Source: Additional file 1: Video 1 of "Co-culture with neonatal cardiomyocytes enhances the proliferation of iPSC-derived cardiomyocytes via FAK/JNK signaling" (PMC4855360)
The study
The authors grow mouse induced pluripotent stem cells (iPSCs, carrying an Oct4-GFP reporter) as embryoid bodies (EBs) and direct them towards heart muscle cells. EBs form in hanging drops, are kept in suspension, and at 5 or 6 days old are plated on gelatin-coated wells. They are grown alone, or beneath a porous insert carrying neonatal mouse cardiomyocytes or embryonic fibroblasts, to test how a cardiac environment and FAK/JNK signalling affect differentiation.

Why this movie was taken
It is part of the basic description of the differentiating culture, showing EBs and their outgrowths on day 8. It is a single-panel transmitted-light view with no fluorescent signal shown; dark and light reflect optical density and contrast, not a marker. The caption does not say whether this EB was grown alone or in co-culture. No inhibitor or siRNA is mentioned. Frame interval, real duration and scale are not given, and no clock or scale bar is printed.

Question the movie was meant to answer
What, if any, activity do the EBs and their outgrowths show at this stage, and where in the field?

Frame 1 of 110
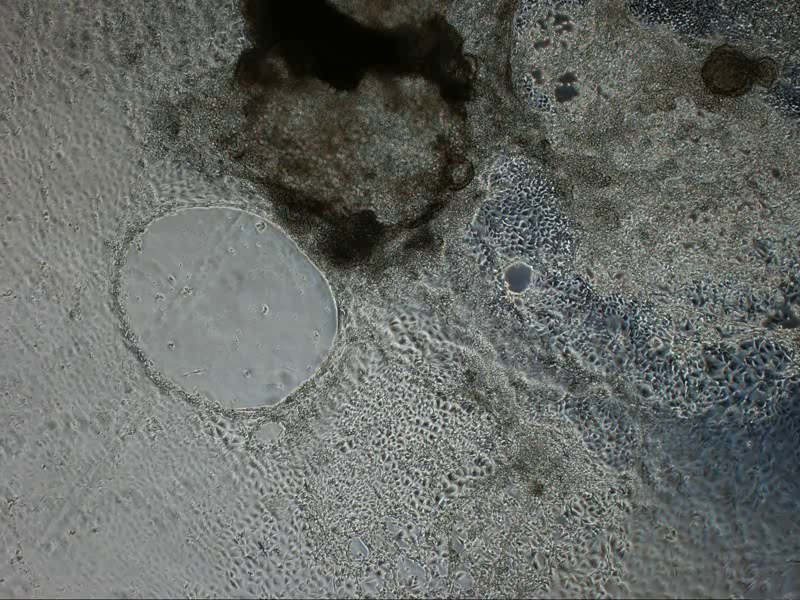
The embryoid body has attached and spread by day 8, so a thick multilayered core now sits within a sheet of migrated and proliferating descendants. The core is dense enough to block most of the light, probably through packed cells with some dead material inside, while the outgrowth thins away from it into mixed territories: tightly packed small cells, a looser cobblestone-like patch and flatter, spread cells. This patchiness fits iPSCs leaving pluripotency along several lineages at once, although morphology alone cannot assign them and Oct4-GFP is not shown.

Beside the core, the sheet surrounds a large, smooth-edged, apparently cell-free opening with scattered debris, and cells are crowded around its rim. The rounded margin suggests tension in the surrounding tissue, perhaps from an actomyosin-rich edge; a fluid-filled cyst is a less likely alternative. Smaller openings lie elsewhere in the outgrowth.

In other mouse EB cultures, cardiomyocytes start beating at about this age: calcium released in each cell drives its sarcomeres, and gap junctions synchronise neighbours, which tug on passive tissue. The movie tests whether that has happened here, and where. A single frame cannot show beating; rhythmic displacement of the core, outgrowth or rim would reveal it.

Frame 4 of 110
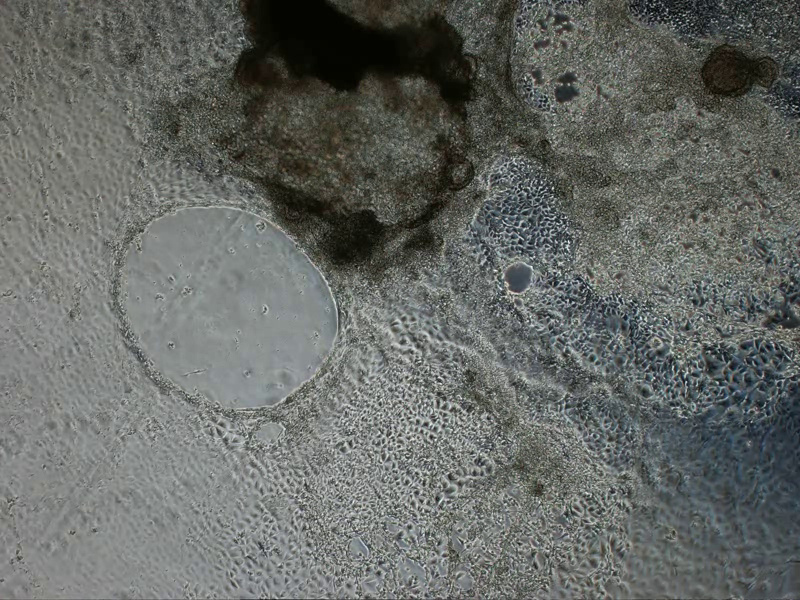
The tissue between the embryoid body's core and the large opening is relaxing, so a contractile focus is already at work here. In the first frame the band around the side of the opening that faces the core is drawn toward one spot, beside the clump at the core's lower edge. The band slides back over the next two frames and is at rest by the last one. The cobblestone-like patch, the debris in the opening and the distant sheet do not move at all, so this is a local recoil and not a shift of the dish.

A fall this quick and this local, while the cells keep their neighbours, suits the end of a muscle-like contraction better than migration. Cardiomyocytes are the probable source: in such cells relaxation follows when calcium is pumped back into the sarcoplasmic reticulum or out of the cell and the sarcomeres let go. The stretched sheet and its attachments to the gelatin would then pull the band back.

One relaxation does not make a rhythm. The movie opened partway through the event, so its start was missed, and the same pull must return at the same place before it can be called beating.

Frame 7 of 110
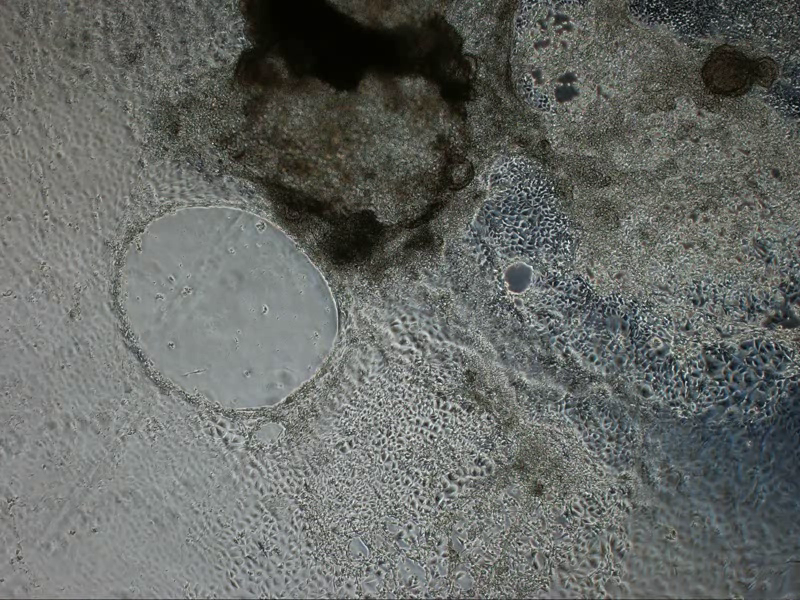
The embryoid body and its outgrowth are at rest, in the pause after the relaxation just seen. The band between the core and the large opening neither stretches nor recoils, the cells beside the core's clump hold the positions they relaxed to, and the small round opening in the cobblestone-like patch keeps its outline and neighbours.

If the focus is made of cardiomyocytes, this is their diastole: calcium is low, the sarcomeres are disengaged and the membrane is moving back toward its firing threshold. The complete stillness is itself informative, because the band shows no slow drift or leftover shortening. The earlier pull therefore released fully and left no sustained contracture, and the outline seen now is the true resting shape.

Without a frame interval I cannot say how long this pause lasts. Migration and division would probably be too slow to show if the frames are closely spaced, so their absence says little about whether the outgrowth is still expanding.

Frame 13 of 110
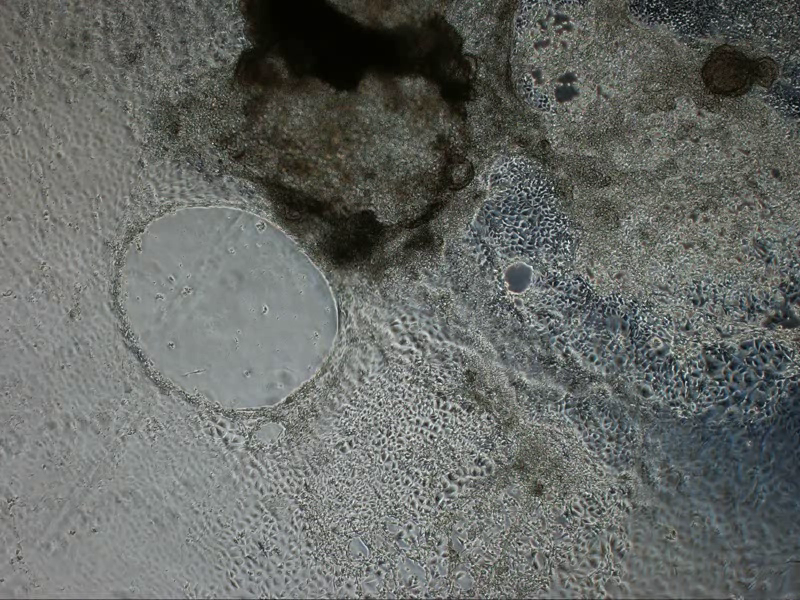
The contractile focus rests for almost all of this interval and then begins to shorten again in its last frame. The band between the core and the large opening holds its place until then. Next, the tissue just below the core's clump starts to move toward the clump, by about a third of the full pull seen at the opening of the movie. The sheet farther along the rim has barely followed, and the flank of the core on the other side has not moved yet.

That order fits a focus beside or under the clump that shortens first and then takes up the slack in its neighbours. In cardiomyocytes the trigger would be a spontaneous action potential: calcium enters, more is released inside the cell, and the sarcomeres engage. The movement is still small, so from this frame alone it is an onset rather than a finished beat, but it starts where tissue recoiled earlier.

The bulk of the core, the cobblestone-like patch and the distant sheet stay still, so whatever is activated does not spread to them visibly.

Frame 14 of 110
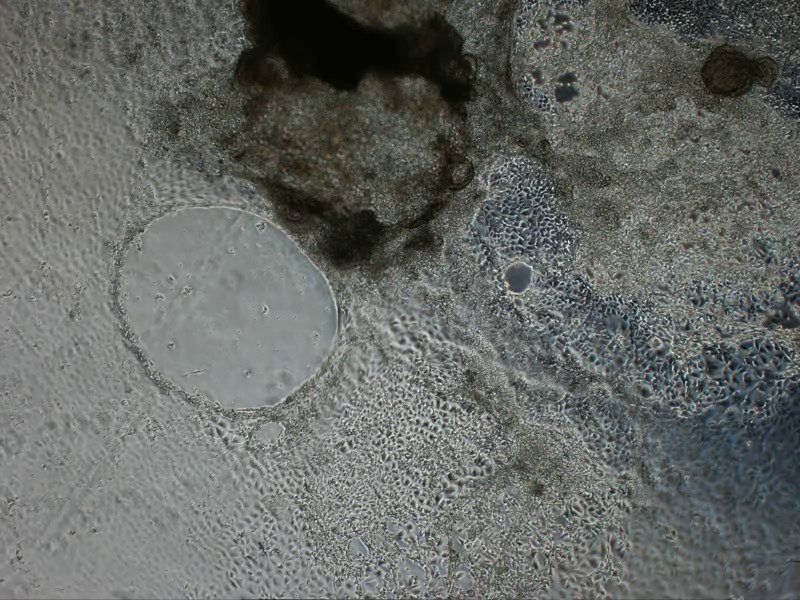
The tissue between the core and the large opening is contracting. Within one frame the band goes from a slight shift to nearly its full pull, and its cells converge on a spot between the core's clump and the rim. The sheet alongside the opening slides toward the clump from one side, and the tissue on the core's flank slides toward it from the other. The rim changes shape with them: the stretch next to the clump is drawn away from the opening, while the neighbouring stretch bows slightly into it. The largest movement is only about one percent of the opening's width.

Convergence from two sides places the shortening cells at that spot, with the rest of the band towed along. The outer edge of the band is stretched because the sheet beyond it stays anchored. Debris in the opening and the opposite rim hold still, so the dish has not moved.

Cardiomyocytes are the probable source, as a rise this fast matches sarcomeres engaging after calcium release. The pull has the same place and direction as the one released at the movie's opening, so a repeat is now visible, although two events do not yet show a rhythm.

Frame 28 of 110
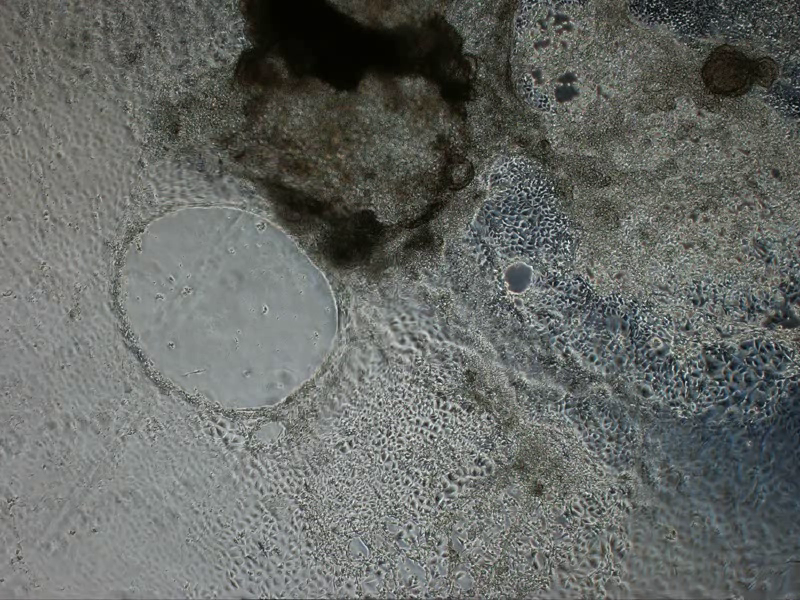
The focus beside the core's clump completes one beat and starts another, so the outgrowth is contracting repeatedly. The pull held through about frame 16 and was released by frame 17, when the band returned to its resting position. It stayed there until about frame 26, then was drawn in again and is near its peak in the last frame. The rim looks unchanged between the first and last frames because both catch the tissue contracted.

The cycle of quick shortening, a hold of two or three frames, quick release and a longer rest is what cardiomyocytes would produce as calcium rises and is cleared. The two peaks are about 14 frames apart, and the contracted part takes roughly a quarter of the cycle. Both pulls are equally large and converge on the same spot, which suggests the same cells fire each time, probably coupled through gap junctions.

The cobblestone-like patch, the small round opening and the distant sheet show no matching movement, so the beat is local. The sheet regains its resting shape between pulls, as expected if junctions and attachments to the gelatin store the stretch and give it back.

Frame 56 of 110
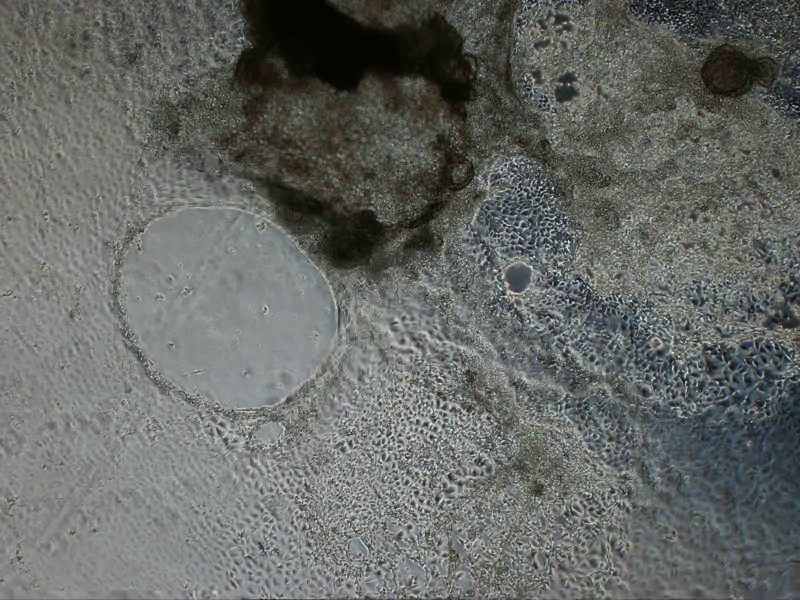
The focus beside the core's clump keeps beating at a steady pace. The contraction at frame 28 is released by about frame 31, the band rests, contracts again around frames 41 to 43, rests, and is contracted once more at frame 56. The peaks are about 14 frames apart, as before, and each pull is of the same size and converges on the same spot.

Even spacing with a constant pull is the behaviour of a spontaneous pacemaker. In other cultures, mouse iPSC embryoid bodies first beat between days 7 and 9 (PMC8704771), with no nerve or external pacing, and a small coupled cluster of immature cardiomyocytes could do this here. The tissue behaves elastically: the band returns to the same rest position after every pull, the opening neither closes nor widens, and no tearing or creep builds up.

The movement takes in the half of the rim facing the core and the sheet just behind it, whereas the opposite rim, the cobblestone-like patch and the distant outgrowth stay still. Those areas are probably non-contractile or not coupled to the cluster, although movement too small to resolve cannot be excluded there.

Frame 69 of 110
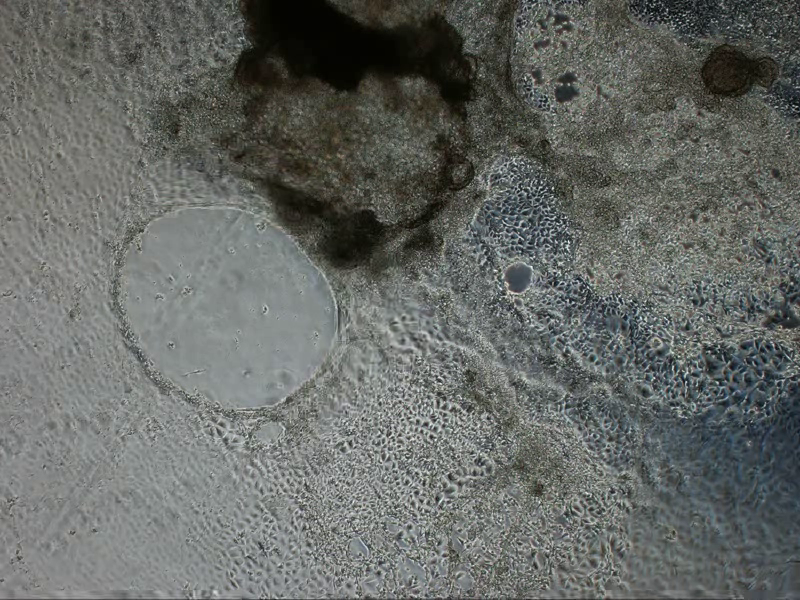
The focus beside the core's clump goes through another full relaxation and contracts again, so the rhythm continues. The pull at frame 56 is released by about frame 59, the band rests until about frame 67, and it is drawn toward the clump again at frames 68 and 69. The rim has the same arc in the first and last frames because both fall at the peak of a beat, about 13 frames apart.

The spacing is close to that of the earlier beats, so the cells pacing this cluster are firing regularly. Each pull is as large as before, which argues against fatigue or a spread to new tissue. Between beats the band returns to its resting length with no creep, tearing or detachment, so junctions and adhesions carry the load well. Steady actomyosin tension may still hold the rim smooth, but it cannot account for a repeated pull and release.

Debris in the opening and the small opening beyond its far edge do not move, so the force does not reach across. The opening does not close, which shows no net cell advance into it over these frames.

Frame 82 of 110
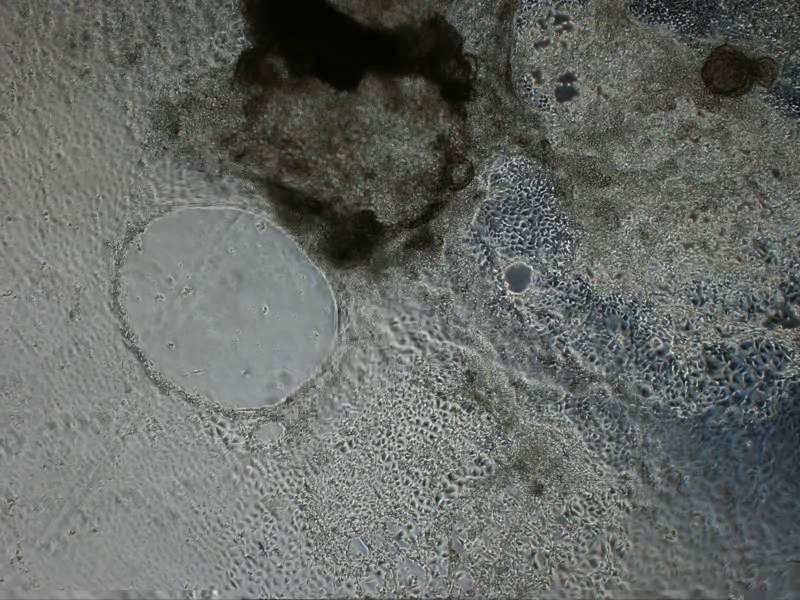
The focus beside the core's clump beats on unchanged. The contraction at frame 69 is released by about frame 72, the band rests until about frame 80, and at frames 81 and 82 its cells again converge on the same spot beside the clump. The interval between peaks is about 13 frames, a little shorter than the earliest ones but within the uncertainty of one frame.

A regular beat of constant size and place suggests that a single pacing site drives the cluster, and that its cells are coupled well enough to shorten together. The band reaches the same rest position each time, so the cardiomyocytes, if that is what they are, relax fully between beats. Progressive shortening, which would suggest sustained contracture, is absent, and so are tearing and detachment.

The outer border of the moving band is where the pull dies out. Beyond it the cobblestone-like patch, the far rim and the distant sheet remain still, so the stretch is probably taken up by nearby non-contractile cells and their attachments to the gelatin.

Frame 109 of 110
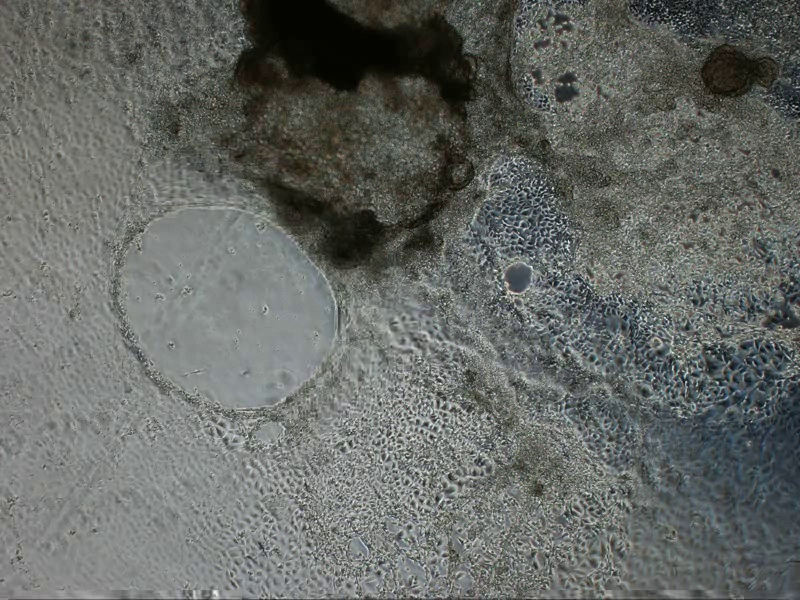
The focus beside the core's clump is still beating as the movie ends, and the last frames catch it contracted. The pull at frame 82 is released by about frame 85, a complete beat follows at about frames 95 to 98, and after another rest the band is drawn in again at frames 108 and 109. Peaks stay 13 to 14 frames apart, and the pull is as large as in the earlier beats.

The rhythm has therefore held through the whole movie with little variation. This is best explained by a spontaneously active cluster of cardiomyocytes at the core's edge, beside or beneath the clump, shortening together through gap junctions and towing the neighbouring sheet and rim. The movie does not report calcium, sarcomeres or voltage, so the cell type is inferred from the behaviour.

Between beats the band always regains its resting position, the debris in the opening does not move, and the cobblestone-like patch and small round opening keep their neighbours. The distant outgrowth shows no beating, but very weak or isolated cardiomyocytes could be missed. Calcium imaging and sarcomere staining would test the identity and extent of the active cells.

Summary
By day 8 the embryoid body has attached and spread, leaving a dense multilayered core within a patchy outgrowth that surrounds a large, smooth-edged opening. The patchiness fits several lineages, but morphology cannot assign them. A band of tissue where the core meets the opening beats rhythmically throughout.

The movie opens at the end of a contraction, with relaxation over frames 1 to 3. The band then contracts at about frames 14, 28, 42, 56, 69, 82, 96 and 109, one beat every 13 to 14 frames. Each beat rises in one or two frames, holds for two or three, releases quickly, and is followed by a longer rest. Cells converge from both sides on a spot between the core's clump and the rim; the largest movement is about one percent of the opening's width. The rim next to the clump is drawn away from the opening and the neighbouring stretch bows slightly into it. Between beats the tissue always returns to the same position, so it relaxes fully and behaves elastically. Real time is unknown, so I cannot convert this to beats per minute.

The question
The movie answers this: part of the outgrowth beats spontaneously and regularly. The activity is confined to the half of the rim facing the core and the tissue just behind it, with its centre beside the core's clump. All beats have the same place and direction, and their size stays about the same. The bulk of the core, the opposite rim, the debris in the opening, the cobblestone-like patch and the distant outgrowth show no visible beating, which rules out a shift of the dish. The kymograph samples only the far rim, so its straight bands confirm stillness there and say nothing against the beat. Several of the frames described (1, 14, 28, 56, 69, 82 and 109) fall in the contracted phase, so comparing them with one another hides the movement.

A small coupled cluster of cardiomyocytes is the probable source. In another study, mouse iPSC embryoid bodies first beat between days 7 and 9 (PMC8704771). This movie shows the mechanics only; calcium, sarcomeres and the effect of co-culture are not reported.

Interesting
First, one compact focus seems to tow much of the moving band. Tissue converges beside the clump and is stretched at the band's outer border, so many of the moving cells may be passive. I am fairly confident of the convergence and less so of which cells are active, because the clump is too dark to follow inside. Calcium imaging with troponin staining would separate active from passive cells.

Second, the beat stops short of the cobblestone-like patch and the distant sheet. These may lack cardiomyocytes, lack coupling to the focus, or be anchored too firmly to move. The compact patch may be epithelial or endodermal, but its identity is a guess. Staining for E-cadherin, FOXA2, cardiac troponin and connexin 43, with dye-transfer tests, would address this. The moving tissue also loses fine texture over the movie while still areas do not; compression of moving regions explains this, so I would not read biology into it.

Third, the large opening stays rounded and does not close despite being tugged at every beat. Its crowded rim may carry an actomyosin cable, or cells may adhere poorly inside it; a fluid-filled cyst is less likely. I am moderately confident that the rim is under tension. Laser-cutting the rim, staining actin and phospho-myosin, and focusing through the opening would test this.

